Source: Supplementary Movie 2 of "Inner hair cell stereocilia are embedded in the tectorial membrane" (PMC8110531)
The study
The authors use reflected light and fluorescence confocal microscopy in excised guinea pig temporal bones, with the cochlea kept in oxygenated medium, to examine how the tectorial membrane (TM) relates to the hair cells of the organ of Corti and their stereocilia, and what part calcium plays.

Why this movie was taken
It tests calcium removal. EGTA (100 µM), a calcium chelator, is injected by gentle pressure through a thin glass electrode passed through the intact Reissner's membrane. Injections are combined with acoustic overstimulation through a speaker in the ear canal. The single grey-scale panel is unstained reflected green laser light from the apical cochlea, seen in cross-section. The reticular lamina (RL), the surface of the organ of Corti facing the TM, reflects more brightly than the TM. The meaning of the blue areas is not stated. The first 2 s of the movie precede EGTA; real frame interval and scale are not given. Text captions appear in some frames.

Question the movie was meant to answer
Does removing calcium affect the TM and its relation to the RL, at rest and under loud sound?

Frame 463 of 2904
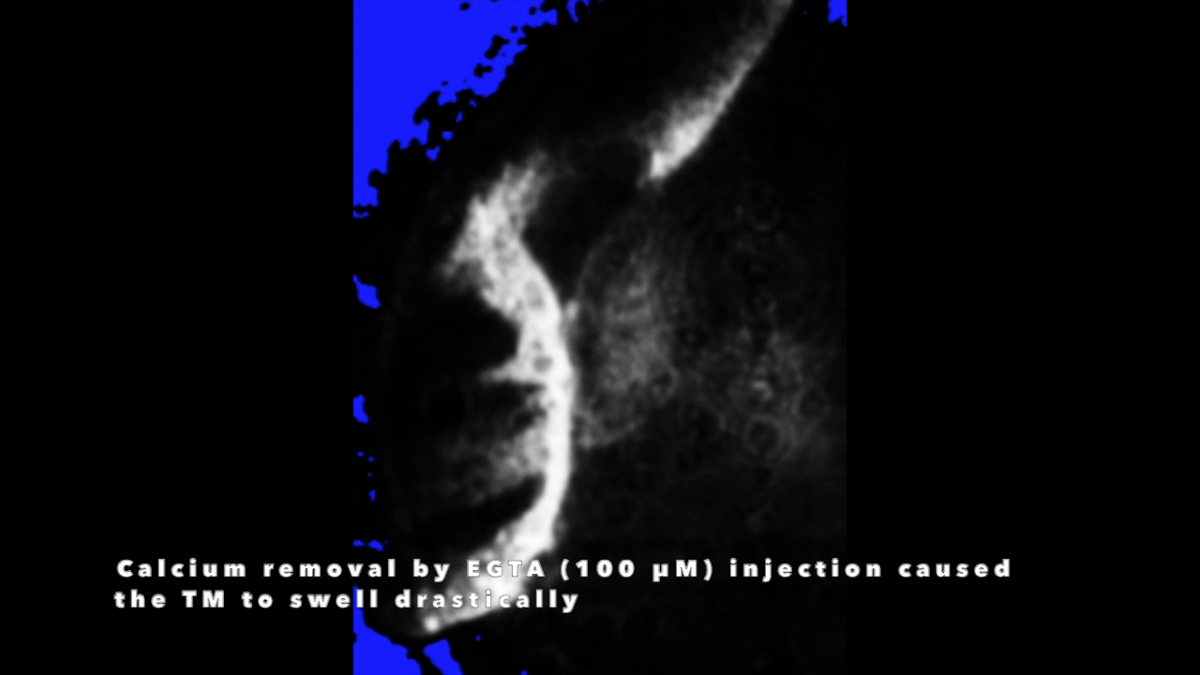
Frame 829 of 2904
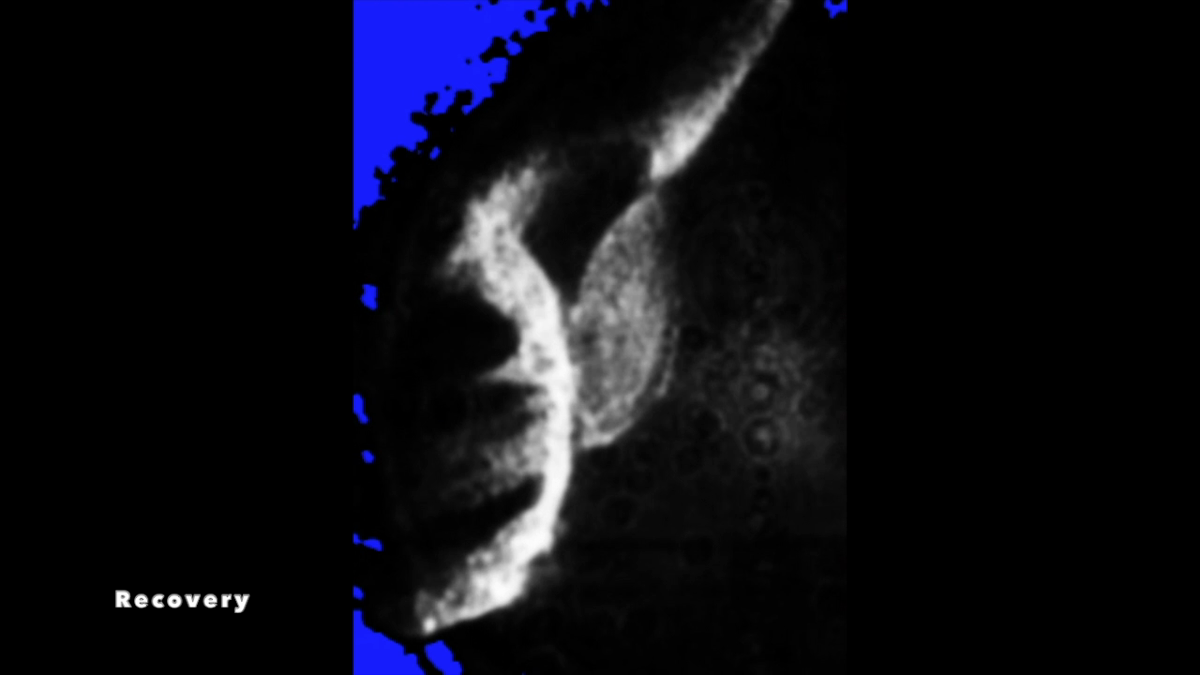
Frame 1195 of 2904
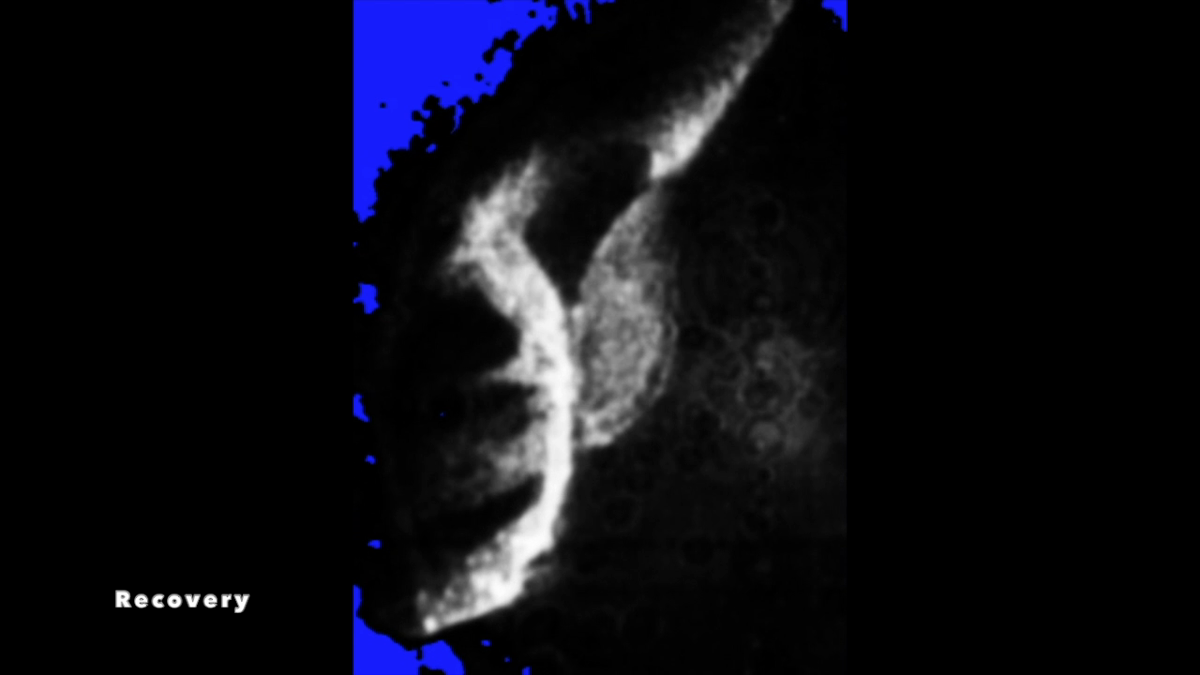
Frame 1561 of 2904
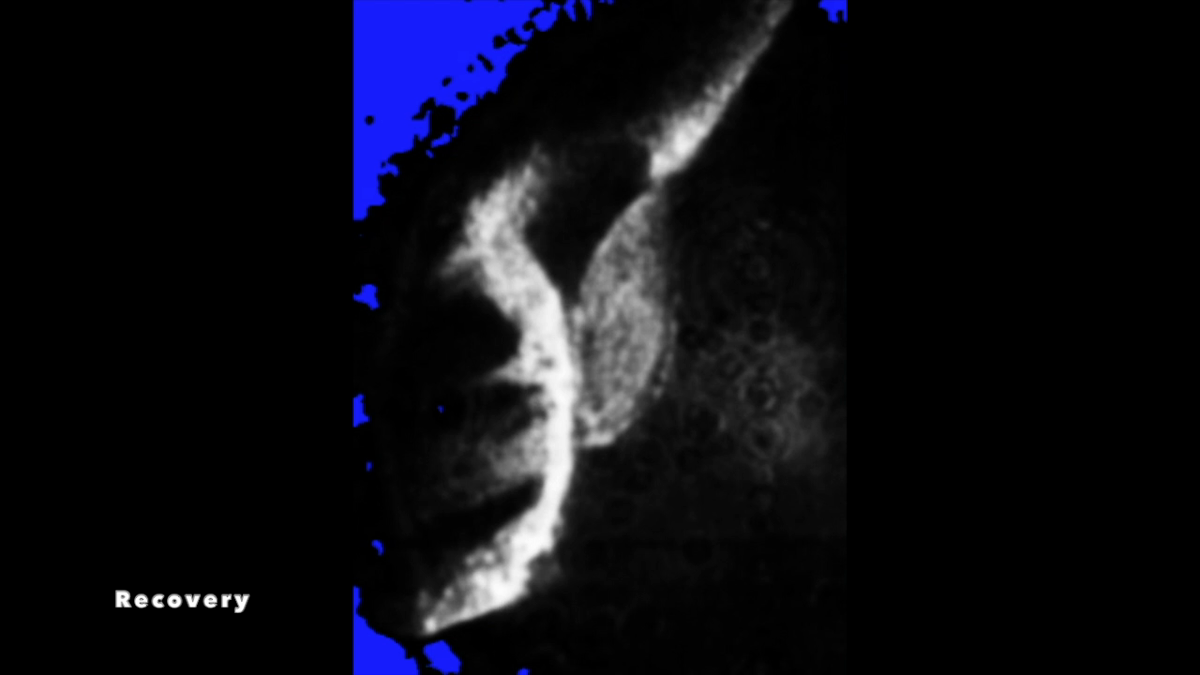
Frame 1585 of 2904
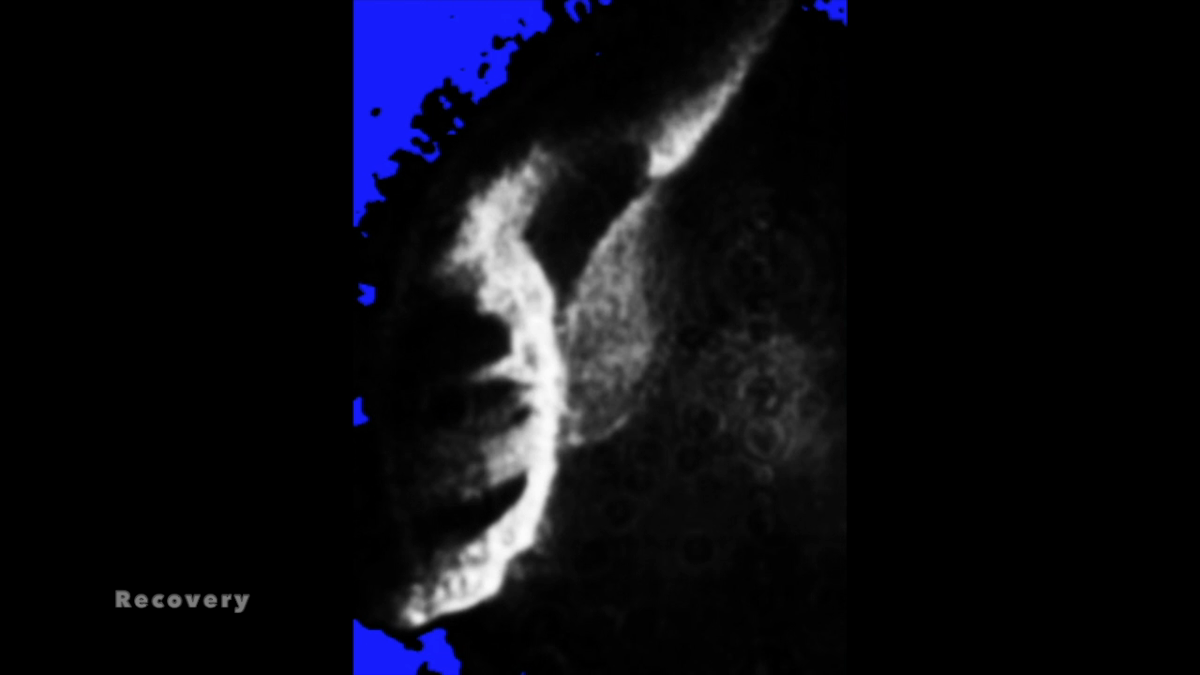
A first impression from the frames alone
A surface skin may separate from the TM core and outlast the dilution of the gel. Frames: no separate surface line is resolved at baseline. After the first EGTA a thin rim line curves from the reticular lamina (RL) around the dim gel (166-463). During recovery a dotted second contour runs parallel to the core's endolymph-facing face (663-1574). In the second swelling, bead-like spots mark the rim outside the dense core (1657-1723). At the end, a thin folded line hangs from the limbus (2455-2899). Knowledge: the TM has a fibrous surface layer (covernet) and a marginal band that differ in make-up from its striated core. Inference: these could all be one surface layer, with calcium holding the skin to the core. Swelling would then be partly delamination with dilute gel between the two. The notes weigh a loose layer against a fringe at 663-1561, but do not link it to the later beads or the final strand.

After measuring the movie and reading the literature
Low calcium unmasks a rim around tectorial membrane
In one filmed guinea pig ear, calcium removal made the gel over the hearing cells swell into a dense core and a dim outer zone with a thin bright rim along its outer lower edge, and the rim stayed off the core after the core brightened again; similar lines on the upper face are largely optical fringes, and the final strand was not shown to be the same rim.

What is missing comes first. There is no label for the surface layer, no z-stack and no vehicle injection in this movie, and only one EGTA movie, so cause and identity are untested.

The tectorial membrane (TM) is a fibre-filled gel with a fibrous surface net and a dense band at its free edge (established knowledge). The first reader proposed that calcium removal frees a surface skin, seen as a rim, a dotted contour, beads and a final strand.

Part is real. Before EGTA the endolymph edge is one sharp step; afterwards the fall is about four times wider. Moving fringes cancel when averaged over their own period. After that, a separate outer peak remains on 7 of 10 rays across the outer lower edge in the first swelling and on 6-7 of 10 in recovery. A shorter average of the second swelling gives 7 of 10, and baseline gives 0 of 10. The rim moves out, part of the way back, then out again to almost the same place. In recovery rim and core stay about 15 px apart, perhaps 8 um. The gel regains its brightness but not its single edge.

Part is optical. Concentric fringes move across the field throughout, also before EGTA and in empty endolymph. On the upper face, where the parallel lines lie, averaging leaves a line on 0 or 1 of 11 rays in swelling 1 and recovery.

Part is unsupported. The beads' fixed positions are not specific to the rim. After detachment the lower rim looks lost, but the peak count in the third swelling is ambiguous. The final strand runs out of the field, and has weak signal above it when it first appears. The authors describe the TM retreating to the limbus and show a folded "Detached TM", so the strand is more simply the collapsed TM.

A surface layer carried out by swelling gel fits best. A gradient of calcium loss with a brighter boundary is the main rival, because the gap is dim rather than empty. "Calcium glues skin to core" goes beyond the data.

The source paper does not mention a rim, though Fig. 1j shows one. Separation of surface layers from the TM core is known in Tecta mutant mice. EGTA swelling was seen elsewhere at 1 mM in 4 of 9 preparations, while an earlier 100 uM study found no change in area. What is left as new is an acute version in unfixed tissue, in one preparation. The test is a labelled z-stack of covernet and collagen before, during and after EGTA, with a vehicle control.

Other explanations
1. Interference fringe. FOR: moving rings are present throughout and cross the upper face. Upper face: about 90%, since its lines vanish when averaged over a fringe period. Lower edge: about 6%, since the rim survives that averaging, does not drift at fringe speed and is absent at baseline although fringes were present.

2. Graded calcium depletion with no separate skin: the outer gel dilutes most and its margin is only a brighter boundary. FOR: the gap is dim, not empty; a dim shell lies on both faces. AGAINST: the rim is a true peak on most lower rays and the gap persists while the core re-brightens. About 35%.

3. Change of optical plane: tilt of the swollen TM brings a second edge into the slice. FOR: single plane, no z control. AGAINST: same place in two swellings, similar rim in Fig. 1j. About 10%.

4. Injection pressure or fluid rather than calcium loss. FOR: no vehicle injection in the movie. AGAINST: a later guinea pig study reports that endolymph injections alone did not change TM area (PMC12569810); the rim itself was not assessed there. About 10%.

5. Final strand = collapsed or retracted whole TM or its free edge. FOR: weak signal above it at first appearance (18.9 against 5.7-7.9 before, 12.5 late); the legend says the TM retreated to the limbus; Fig. 1m labels a folded mass "Detached TM". AGAINST: it looks thin. About 80%.

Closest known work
PMC8110531 (source, opened): same experiment; prints the rim in Fig. 1j, does not mention it.

PMC3990158 (nearest for the mechanism; opened, passages): in Tecta mutant mice covernet fibrils are "often partly separated" from the collagenous matrix, Kimura's membrane is delaminated and the marginal band displaced; in wild type the covernet fibrils are continuous with the matrix. Same: surface layers can part from the core. Differs: genetic, fixed tissue, not acute or calcium linked.

PMC6325554 (opened, passages): Tecta Y1870C mice, Kimura's membrane and marginal band detached. Same differences.

PMC12569810 (opened, passages): guinea pig; 1 mM EGTA swelled the TM in 4 of 9 preparations, and 100 uM in an earlier study did not change TM area, which is at odds with the source paper. No rim in the passages read; its figures could not be viewed.

PMC12399869 (opened): no match. PMC6582249: seen in search, not opened. Older swelling studies of isolated TM were not reachable.

Left as new: description and measurement of a rim and dilute zone that appear after EGTA in unfixed tissue and persist in recovery, in one preparation.

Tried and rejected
- Duplicate/splice check: no repeated frames flagged; large jumps fall at caption transitions and during loud sound, so kinetics across them were not used.
- Automatic outermost-ridge trace failed on the upper face; a guided trace was used.
- First ridge score was not specific, being positive in almost all states after EGTA; replaced by the fringe-cancelling peak count.
- Bead persistence (0.82-0.95 along the rim) was withdrawn: contours shifted by -8 or +12 px give similar lower-face values.
- Swelling 3 peak count (6 of 10 lower, 5 of 11 upper, other radii) does not settle whether the rim is lost.
- Mass balance: TM reflectance 940 at baseline, 490-560 in swelling 1, 1345-1481 in recovery, so reflectance is not conserved and cannot be used; the strand also leaves the field.

